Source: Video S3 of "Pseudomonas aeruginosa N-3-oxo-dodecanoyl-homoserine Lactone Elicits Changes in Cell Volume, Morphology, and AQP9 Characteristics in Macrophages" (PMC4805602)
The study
The authors expose human primary macrophages, differentiated for 7–8 days from blood-donor monocytes, to 3O-C12-HSL, a quorum-sensing signal molecule of the bacterium Pseudomonas aeruginosa. They examine cell shape, area and volume, and the water channel aquaporin 9 (AQP9), using live imaging, fixed-cell microscopy and expression assays.

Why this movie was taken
It is the 50 µM 3O-C12-HSL condition in a set of five 2D live recordings; the others are vehicle (0.02% DMSO), 10 µM 3O-C12-HSL, an AQP9 inhibitor (HTS13286) alone, and inhibitor plus 50 µM 3O-C12-HSL. Living cells on a glass-bottom dish in serum-free medium were filmed with a JULI bench-top microscope inside an incubator at 37°C, 5% CO2. The single panel is a greyscale, apparently transmitted-light view; no fluorescent marker is described for these recordings. One image was taken per minute for 3 h (180 frames). No clock or scale bar is visible in the frames supplied.

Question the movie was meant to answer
How do the area, shape, protrusions and motility of macrophages behave over time in the presence of 50 µM 3O-C12-HSL?

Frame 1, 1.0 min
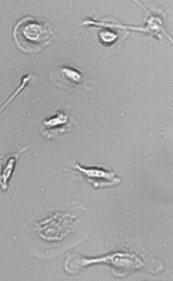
These are human macrophages matured from blood monocytes, crawling cells that use actin polymerisation to push out thin lamellae and narrower processes, grip the dish through adhesions, and pull the rear forward by actomyosin contraction. Water flux matters too: in other leukocytes, AQP9 is thought to let water enter beneath the membrane at protrusions, loosening it from the cortex so that actin can fill the space. The experiment tests how 50 µM 3O-C12-HSL, a lipid-like bacterial signal known to enter mammalian cells, alters this balance of spreading, contraction and volume.

At 1 min the macrophages are already adherent and strikingly varied. Some are spread like a fried egg, with a granular, organelle-rich centre ringed by a thin, faint lamella; the largest is very flat. Others keep a compact, strongly refractile body, meaning a thick one, with only a faint skirt around it. Several are polarised: one has a broad lamella at one end and a stalk ending in a rounded, spread pad at the other, and others carry long, slender processes.

Such diversity is typical of donor-derived macrophages, so these shapes probably mostly predate any response. The interval since the signal was added is not stated, and a single frame cannot show which edges are advancing or retracting, so this is the reference for each cell's later change.

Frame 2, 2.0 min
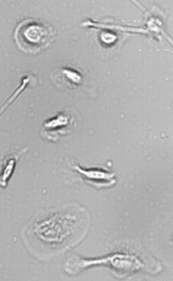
Within a minute, the macrophages remodel their thin edges while their bodies stay in place, as expected when actin turns over rapidly in lamellae but adhesions still hold the cell. The compact cell near the middle shows this best: the small bright mounds in its skirt become broader, curved folds, and another fold appears on the neighbouring flank. These are probably membrane ruffles, where actin-driven membrane lifts off the dish instead of gripping it.

The spindle-shaped cell below it pulls in the blunt lobe at one end, and its side fold becomes smoother, suggesting local contraction or loss of adhesion. The rounded pad of the stalked cell loses its crisp rim and looks more crumpled, while the largest flat cell barely changes.

Several cell bodies look brighter and less detailed, but a slight focus shift could explain that, so it is not evidence of swelling. Ruffling is also normal in untreated macrophages, so it cannot yet be credited to 3O-C12-HSL.

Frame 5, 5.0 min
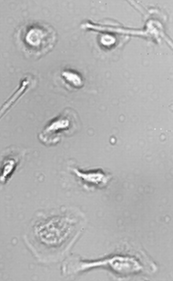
The macrophages now change at their edges in two ways: some margins come under tension and pull in, while others advance. The largest flat cell shows the tension best. Its smoothly rounded lamella becomes angular by 3 min, with straight, thickened sides meeting at corners, and then narrows slightly. Probably the edge has let go between a few remaining adhesions, and actomyosin is pulling it taut between them. The stalked cell changes similarly: its rounded pad becomes squared off and its opposite lamella draws back to a point.

The spindle-shaped cell continues to retract, its side fold shrinking to a small ruffle as its body shortens. The compact cell does the opposite, extending a smooth, thin lamella on one flank while its ruffle pushes outward on another, so its protrusive actin machinery is clearly active. A free particle beside the spindle-shaped cell at 2 min moves away from it, a body in the medium rather than part of the cell.

Such near-simultaneous edge tension could be an early 3O-C12-HSL effect, but transfer to the microscope or ordinary protrusion–retraction cycling could also produce it. The vehicle recording favours these alternatives: its cells also redraw their margins and thin a long tail in the first minutes.

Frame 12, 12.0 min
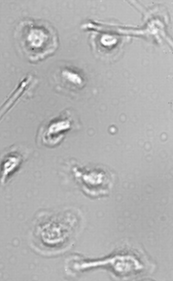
The macrophages shift toward actin-driven spreading and ruffling, and several edges that were under tension relax. The spindle-shaped cell reverses its retraction: its small side ruffle grows steadily from 6 min into a broad, folded lamella, which extends around much of the body by 12 min, while its pointed end becomes knobbly. The round fried-egg cell builds a thick, ruffled rim, and the small cell beside the long process widens its skirt.

In the compact cell, the smooth flank lamella crumples and draws back. On the opposite side, the ruffle curls around dark pockets by 9 min, and a thin new edge appears beyond it from 10 min. The pockets could be forming macropinosomes or just gaps between folds.

The largest flat cell loses its straight sides and corners and becomes rounder and smaller, probably as its last corner adhesions release. The stalked cell's squared pad also rounds up. The free particle slows and comes to rest on the open dish by about 8 min, probably sticking there. Such reversals favour protrusion–retraction cycling over sustained contraction; bodies barely travel, and a 3O-C12-HSL effect remains unproven.

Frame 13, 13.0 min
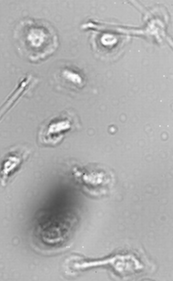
The macrophages continue the same slow edge remodelling, with no sudden collective response in this minute. The dark, blurred patch over the largest flat cell is most likely something out of focus in the light path, perhaps a detached cell or debris drifting above. It appears within one frame and extends well beyond the cell, whose curved rim and granular centre stay in place beneath it, so it should not be read as swelling, contraction or death.

Elsewhere, actin-rich edges keep turning over. In the spindle-shaped cell, the lower fold becomes fainter and less crisp, probably because the ruffle is flattening. The compact cell's curled ruffle remains, with its dark pockets still between the folds, so their closure into macropinosomes is not shown. The cell at the field's left margin shows a clearer thin lamella on one flank, while its narrow tail looks more beaded. All the bodies hold position, consistent with continued adhesion.

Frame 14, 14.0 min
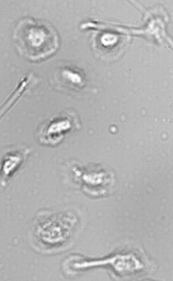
The macrophages stay attached and keep remodelling their edges, and the largest flat cell proves to be unharmed. The shadow has gone within a minute, leaving a continuous thin lamella around an organelle-rich, granular centre, which confirms that something passed through the light path. The granular cytoplasm reaches into a lobe on the side facing the spindle-shaped cell. This lobe was partly visible under the shadow, so it cannot be called new growth.

Some ruffled margins now look flatter: the round fried-egg cell's lumpy rim becomes a smoother, more continuous band, and the stalked cell's crumpled pad regains a rounded edge. Probably the folded membrane is settling back onto the dish as actin turns over, though a small focus change could add to this smoothing. The spindle-shaped cell's lower fold is distinct again, so its earlier fading was probably not lasting flattening. With no shared contraction or swelling, nothing here is specific to 3O-C12-HSL.

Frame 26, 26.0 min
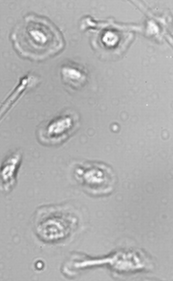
The macrophages convert much of their ruffling into smoother lamellae while redistributing their edges, so some cells spread as others withdraw. In the compact cell, the dark pockets fade and by about 22 min the folds have merged into a continuous skirt. No moving vesicles appear, so gaps between folds now seem likelier than macropinosomes. The spindle-shaped cell likewise gains an almost continuous rim, and the round fried-egg cell spreads outward with one taut corner.

The cell at the left margin reverses its ends: a thin fan replaces its beaded tail from about 16 min, while its opposite pointed process withdraws and its body turns. Probably actin assembly dominates at the new front and actomyosin contraction at the other end. The largest flat cell draws its lower lamella close to its granular centre, while its upper edge thickens and straightens; by 26 min it covers only about two-thirds of the area it had at 2 min. A second free particle enters below it at about 20 min and settles on the dish by 22 min, clear of the cell.

Bodies still barely travel. With cells diverging, neither uniform spreading nor a specific 3O-C12-HSL effect is established, and thickness changes cannot be read as volume.

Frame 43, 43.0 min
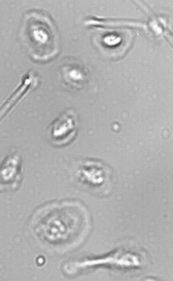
The macrophages keep trading spread area between cells, and the largest flat cell now reverses its withdrawal. From about 29 min its lamella advances, first along the upper edge and then around the flank and lower side, until a broad, rounded rim surrounds the granular centre. Actin assembly and new adhesion probably outpace contraction there.

The round fried-egg cell does the opposite. It stays wide until about 32 min, then pulls in one flank, fastest between 37 and 40 min, leaving a narrow oval; adhesions on that side probably let go. The compact cell also withdraws one end by about 35 min, while the stalked cell's forked pad condenses into a single tapered process with a rounded tip.

The small cell between the fried-egg and compact cells loses much of its refractile body as its faint skirt widens, suggesting flattening rather than a measurable volume change. Bodies travel little, so 3O-C12-HSL has not visibly stopped protrusion, but asynchronous cycling still cannot be attributed to it.

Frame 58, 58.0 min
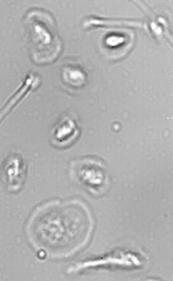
The macrophages become more polarised, several advancing one edge while withdrawing another. The spindle-shaped cell shows this most clearly: from about 48 min it sends a thin lamella toward the cell at the left margin, while its opposite side draws into a short trailing point. Actin assembly probably drives the new front as contraction and adhesion release act behind. The left-margin cell shifts inward until its whole outline is visible, a small but real displacement.

The largest flat cell keeps spreading until its rim is continuous, and its granular centre loses contrast, consistent with thinning. The particle that had settled below it now shifts toward it, first at 43–46 min as the lamella nears and again once the thick rim reaches it at about 53 min, while the other settled particle stays still. The cell may be drawing it in by a thin edge or filopodium that cannot be resolved; macrophage filopodia can hold surface-bound bacteria until a lamella slides beneath them (PMC3791455). Contact is visible, uptake is not. The fried-egg cell spreads at both ends but indents along one flank, becoming kidney-shaped, probably under local tension. The stalked cell's rounded tip shrinks to a taper.

Spreading and withdrawal therefore still coexist nearly an hour into recording, and this movie alone cannot credit either to 3O-C12-HSL.

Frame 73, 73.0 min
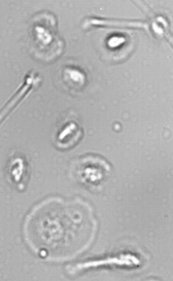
The macrophages keep remodelling locally rather than migrating, with fronts shifting around the cell and old fronts collapsing. The spindle-shaped cell swings its main lamella away from the left-margin cell, building a broad arc along its upper flank from about 65 min while its trailing point shrinks, probably as rear adhesions release. The left-margin cell loses the fan it built earlier: the fan narrows to a rounded knob by 73 min, and a thin, straight-edged side lamella seen at 71 min does not hold. The fried-egg cell also draws in, mainly at its top, but keeps its notch.

The largest flat cell stays widely spread. A small ringed structure becomes clear in its granule-poor lobe at 71 min and persists; it may be a vacuole, though a nucleolus or attached particle coming into focus is possible. The particle at its rim now lies slightly inside the edge, which fits the membrane advancing around or beneath it, but engulfment is not shown. The vacuole-like structure is in one cell only, so it is weak evidence for a 3O-C12-HSL effect.

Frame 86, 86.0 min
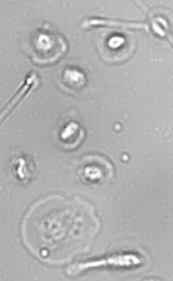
The macrophages keep exchanging lobes for broader fronts, and the fried-egg cell does so most clearly. Its upper lobe shrinks steadily from about 77 min to a small knob by 86 min, while its body shifts away from the lobe and rounds up. The opposite lamella thickens into a continuous rim, briefly angular at 82–84 min. Probably contraction and adhesion release empty the old lobe while actin sustains the new front, removing the earlier notch.

The left-margin cell likewise resorbs its knob and gains a faint ruffled fringe toward the spindle-shaped cell, which keeps its upper arc but pulls in its lower edge.

The largest flat cell spreads further, its area rising by roughly an eighth, with one side coming to a blunt corner. Its rim particle lies deeper inside because the edge advances past it, still without proof of uptake. The ringed structure fades at about 79–80 min, but two or three similar dark-cored bodies occupy the same lobe by 84–86 min, so vacuoles or large endosomes moving through the thin cytoplasm remain plausible and a nucleolus becomes less likely.

A third free particle appears at 84 min, covers a long distance in one minute and then slows beside the spindle-shaped cell. Protrusion thus persists under 3O-C12-HSL, with only short body displacements.

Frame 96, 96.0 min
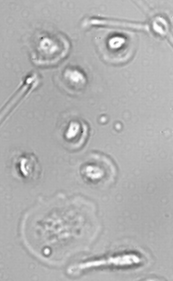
The macrophages continue to advance broad fronts, and some bodies now follow, while the largest flat cell begins to lose its smooth upper edge. From about 88 min that edge forms small bumps, and by 91 min shallow bays separate them and persist. Probably the lamella is pulling back between points that remain anchored; local ruffling could add to the scalloping. Its lower rim holds, so this is not whole-cell collapse. The rim particle moves slightly toward the granular centre, which hints at carriage by the cell, though internalisation remains unproven.

The compact and fried-egg cells shift a short way behind their leading lamellae, and the fried-egg cell's knob is largely resorbed. The left-margin cell also moves inward as its ruffled fringe widens, while the spindle-shaped cell's arc advances. Neighbouring long processes stay fixed, so stage drift does not explain these shifts. Coupled protrusion and body advance thus persist under 3O-C12-HSL, but the small, similarly directed displacements do not establish guided migration.

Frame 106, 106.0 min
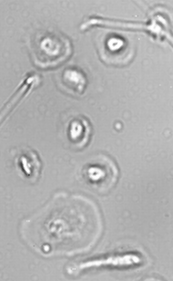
The macrophages continue to remodel separate edges, and the largest flat cell reverses its upper-edge scalloping: bumps merge into a smooth, advancing arc from about 101 min. Its lower side draws in and straightens, leaving a blunt corner, while granules gather centrally. Probably actin protrusion now dominates above and contraction below. Its particle creeps a little further toward the granular centre, again hinting at carriage.

The cell bearing long processes changes fastest, replacing its round body with a knobby outline and an outer arc between 101 and 106 min, probably ruffling or blebbing with lamella extension.

A free particle travels to the small cell between the fried-egg and compact cells, meets its edge at about 103 min and overlaps its body by 106 min. No lamella visibly extends toward it, so overlap is not evidence of capture. The nearby settled particle stays still, but it also drifted in before sticking, so its stillness does not rule out slow drift in the medium; self-propulsion is equally possible. Protrusive behaviour thus persists with 3O-C12-HSL present, without a synchronous response.

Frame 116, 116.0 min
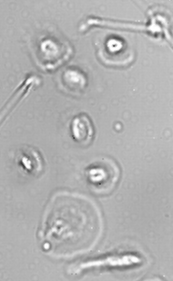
The largest flat cell collapses its lateral corner, slowly until about 111 min and then faster, leaving a rounder outline and a small knob at the edge. Probably the corner's last adhesions release and contraction empties the lobe; its area falls by about a tenth. Its own particle moves only slightly inward while the margin withdraws to it, so the retracting edge does not sweep it along; it may be held by a slower central part of the cell or cling to the dish for now.

The travelling particle crosses the small cell by 109 min, emerges on its far side at 111 min and bends toward the fried-egg cell, whose rim it meets at about 114 min and overlaps by 116 min. The small cell keeps its outline and does not hold it, so this was passage, not uptake. Overlap with the fried-egg cell is likewise no proof of capture; drift and self-propulsion both fit.

In the compact cell, the dark gap between body and leading rim fills from about 113 min, consistent with cytoplasm spreading forward behind its front. Cells again respond separately, so nothing here is attributable to 3O-C12-HSL alone.

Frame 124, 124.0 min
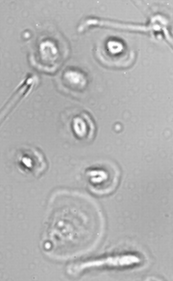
The fried-egg cell does not retain the travelling particle. It follows the cell's lower rim, appears on its flank at 119 min, clears the edge by about 120 min and keeps moving away. Passing two macrophages without being held argues against uptake and filopodial retrieval; it may be a small motile cell or a body drifting close to the dish, and its identity is unknown.

After it leaves, the fried-egg cell draws in its opposite corner and thickens its lower rim, ordinary edge exchange that need not be a response to contact. The small neighbour advances a thin lamella with a straightened edge, and the left-margin cell's fringe widens to a blunt point.

The compact cell's gap behind its rim reopens by about 120 min, so the earlier filling was not lasting forward spread. The largest flat cell resorbs its edge knob, probably by retraction. Protrusion remains active and uncoordinated at two hours.

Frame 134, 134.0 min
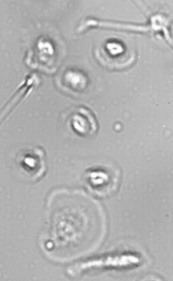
The macrophages keep rebuilding their leading edges while their bodies barely move. The fried-egg cell's thick lower rim fades on one side and folds up on the other, forming a lumpy ruffle along its outer flank by 131–134 min, as its refractile body condenses toward the opposite end. Probably actin-driven membrane there is lifting rather than gripping the dish. The small neighbour turns its straight-edged lamella into a curved rim, and the compact cell's rim arcs further around its upper end as its body tilts, with the gap behind still open. The spindle-shaped cell's rim becomes thinner and uneven, and the left-margin cell's blunt point gives way to a curled fringe.

The largest flat cell's lamella now bulges past its particle, placing it just inside the edge again; uptake is still not shown.

The travelling particle leaves the field by 132 min at an undiminished pace, about a tenth of the largest flat cell's width per minute. Steady onward travel fits self-propulsion, but all the free particles seen have moved in broadly the same direction before stopping or leaving, which fits drift in the medium equally well. Activity remains uncoordinated, so an effect of 3O-C12-HSL still cannot be isolated.

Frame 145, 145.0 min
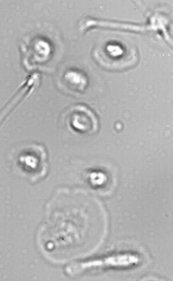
The macrophages keep shifting protrusion from one edge to another, and the largest flat cell does both at once. Its upper edge holds smooth until about 138 min, then breaks into bumps with shallow bays by 143–145 min, as it did near 91 min, and the adjoining corner draws in. Meanwhile a rounded bulge appears beside the particle at 143 min and by 145 min has merged into a broader advancing lobe, returning the cell to about its largest area, one and a half times that at 2 min. Probably tension is pulling the lamella back between anchored points above while actin, perhaps helped by local cytoplasmic pressure, pushes out below. The particle stays put as the edge passes it, so it is not being carried now, although its earlier creep toward the centre means it is not fixed to the dish.

The fried-egg cell's elongated body gathers into a rounder mass from about 141 min while its ruffle climbs the outer flank. The spindle-shaped cell's body also compacts and its rim fades, whereas the left-margin cell's smoothed rim becomes scalloped and wider. Compaction may mean thickening, not volume loss, and cannot be credited to 3O-C12-HSL from this movie alone.

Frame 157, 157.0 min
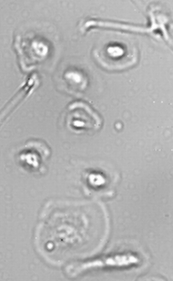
The macrophages consolidate some fronts while withdrawing others, and the largest flat cell finally gives up its scalloped upper edge. The bumps persist to about 147 min, the edge draws back to an oblique slope by 151 min, and it then smooths into a lower, nearly straight margin with a squared corner. Probably the anchored points released and tension evened out along the new edge; the lower rim and the particle inside it stay in place.

The compact cell's thick crescent shrinks to a short bar at its rear as its leading rim moves away and becomes angular, consistent with the front spreading ahead of a lagging body. Its rim now reaches its small neighbour's edge, though contact cannot be resolved.

The left-margin cell narrows its fringe to one curved upper lobe, its lower part breaking into shrinking knobs. The fried-egg cell's ruffle pushes outward, while the spindle-shaped cell's rim becomes lumpy. Late in the recording, edge turnover remains vigorous and local under 3O-C12-HSL.

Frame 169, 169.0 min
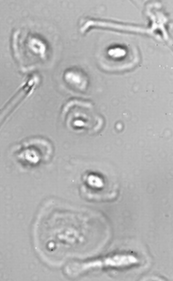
The macrophages now open gaps between neighbours while still rebuilding their fronts. The largest flat cell gives up the corner nearest the spindle-shaped cell: the two edges nearly abut until about 161 min, then the corner slopes away by 165 min and keeps receding, before a passing shadow blurs that side at 169 min. Meanwhile the spindle-shaped cell's separate lumps join into a continuous lower rim. Local adhesion release and contraction probably withdraw one edge as actin fills in the other. Contact-induced retraction is possible, but actual contact cannot be resolved, and this cell collapsed its opposite corner between 106 and 116 min with no neighbour beside it.

The small cell also draws its lower skirt away from the compact cell, whose angular rim broadens and divides into an upper arc and a side lobe. The left-margin cell's lobe breaks into bumps around 161 min, then merges into a wider curved rim, while the fried-egg cell's ruffle straightens and later bows outward. Bodies barely travel in these minutes, so remodelling nearly three hours into recording remains mostly local under 3O-C12-HSL.

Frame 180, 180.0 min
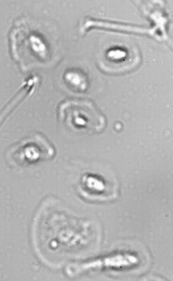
The macrophages end the recording still cycling between protrusion and withdrawal. The largest flat cell keeps losing the side facing the spindle-shaped cell: it narrows to a blunt point by about 173 min, then draws in and rounds off, leaving the upper edge bowed inward and the area about a quarter above its value at 2 min. Contraction probably outpaces adhesion there, as the far rim holds. Its particle resumes creeping inward, away from that fixed rim, so the cell is probably carrying it, either on its surface or inside.

Elsewhere actin-driven spreading continues. The left-margin cell extends a thin lamella on the side opposite its older rim, which becomes angular. The compact cell joins its arc and side lobe into one broader rim by about 171–173 min, and the fried-egg cell widens its ruffled margin as its body elongates.

At 3 h, macrophages with 50 µM 3O-C12-HSL remain attached and dynamic. Short steps have added up: the left-margin and compact cells lie roughly a body length from where they began, while the small cell has hardly moved. Vehicle-treated cells travel similar distances, so this motility cannot be credited to the signal, or to AQP9.

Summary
Macrophages balance actin-driven protrusion and adhesion against actomyosin contraction; water entry through AQP9 may assist protrusion, but nothing here reports actin or AQP9 directly. At 1 min, the cells were flat, compact, spindle-shaped or stalked. Early tension and retraction (to about 5 min) gave way to ruffling and spreading by 12–26 min. The largest flat cell showed the full cycle: it shrank to about two-thirds of its 2-min area by 26–30 min, respread to about one and a half times that area by 86–96 min, lost a corner by 116 min, regained its peak size by 145 min, and lost another side by 180 min, ending about a quarter larger than at 2 min. Spindle-shaped and left-margin cells replaced pointed ends with broad, rim-bounded lamellae, while the stalked cell lost its pad and narrowed. Bodies moved in short steps, but the left-margin and compact cells ended roughly a body length from their starting places. Cells acted asynchronously, and all followed cells stayed attached.

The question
Partly answered. With 50 µM 3O-C12-HSL, the macrophages kept protruding for 3 h. Area cycled in the one cell that could be outlined reliably. Several compact or elongated cells became broader and rounder (1 versus 86–124 min), some with angular rims by 180 min, and the stalked cell narrowed. Broad lamellae were the commonest protrusions. Motility was slow: net displacement ranged from almost none to roughly a body length. In the vehicle recording, cells also reshaped their margins early, extended and withdrew lamellae out of step, and travelled similar distances, so cycling and slow motility are not specific to the signal. In the inhibitor plus 50 µM recording, by eye, lamellae drew in over the first 20–30 min and broadened by 90–180 min, so this sequence is not unique to signal without inhibitor. Faint rims prevented reliable area comparison across recordings, and thickness contrast cannot give volume. A difference in area, or a role for AQP9, needs many measured cells per condition. In related work, macrophages infected with quorum-sensing-competent *P. aeruginosa* were larger and longer, with more AQP9 at front and rear (PMC4558532).

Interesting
First, the largest flat cell may have drawn in and carried a particle. The particle entered at about 20 min, rested clear of the cell from 22 min, shifted toward it from about 41 min as the lamella approached, met the rim by 53 min, and then crept inward in bouts until 180 min, while another settled particle stayed still. Filopodia or a thin lamella could have gripped it, with retrograde actin flow moving it on the surface (bound beads move this way on fibroblast lamellipodia, PMC5299216), or the cell could have engulfed it. Carriage is likely, uptake unproven. Beads with a pH-sensitive dye, membrane labelling and z-stacks would distinguish them.

Second, another free particle crossed the field between about 84 and 132 min, passing two macrophages without being held. It could be a small motile cell or a drifting body; the shared general direction of all three free particles makes drift as likely as self-propulsion. Faster, higher-magnification imaging with a viability or lineage dye, and inert beads to report flow, would test this.

Third, the long, slender process beside the small skirted cell persisted for 3 h while its own cell body and neighbouring lamellae repeatedly changed shape. Microtubules may stabilise it. Persistence is clear; the mechanism is a guess. Live tubulin and actin labelling, with low-dose nocodazole, would test it, in vehicle too.

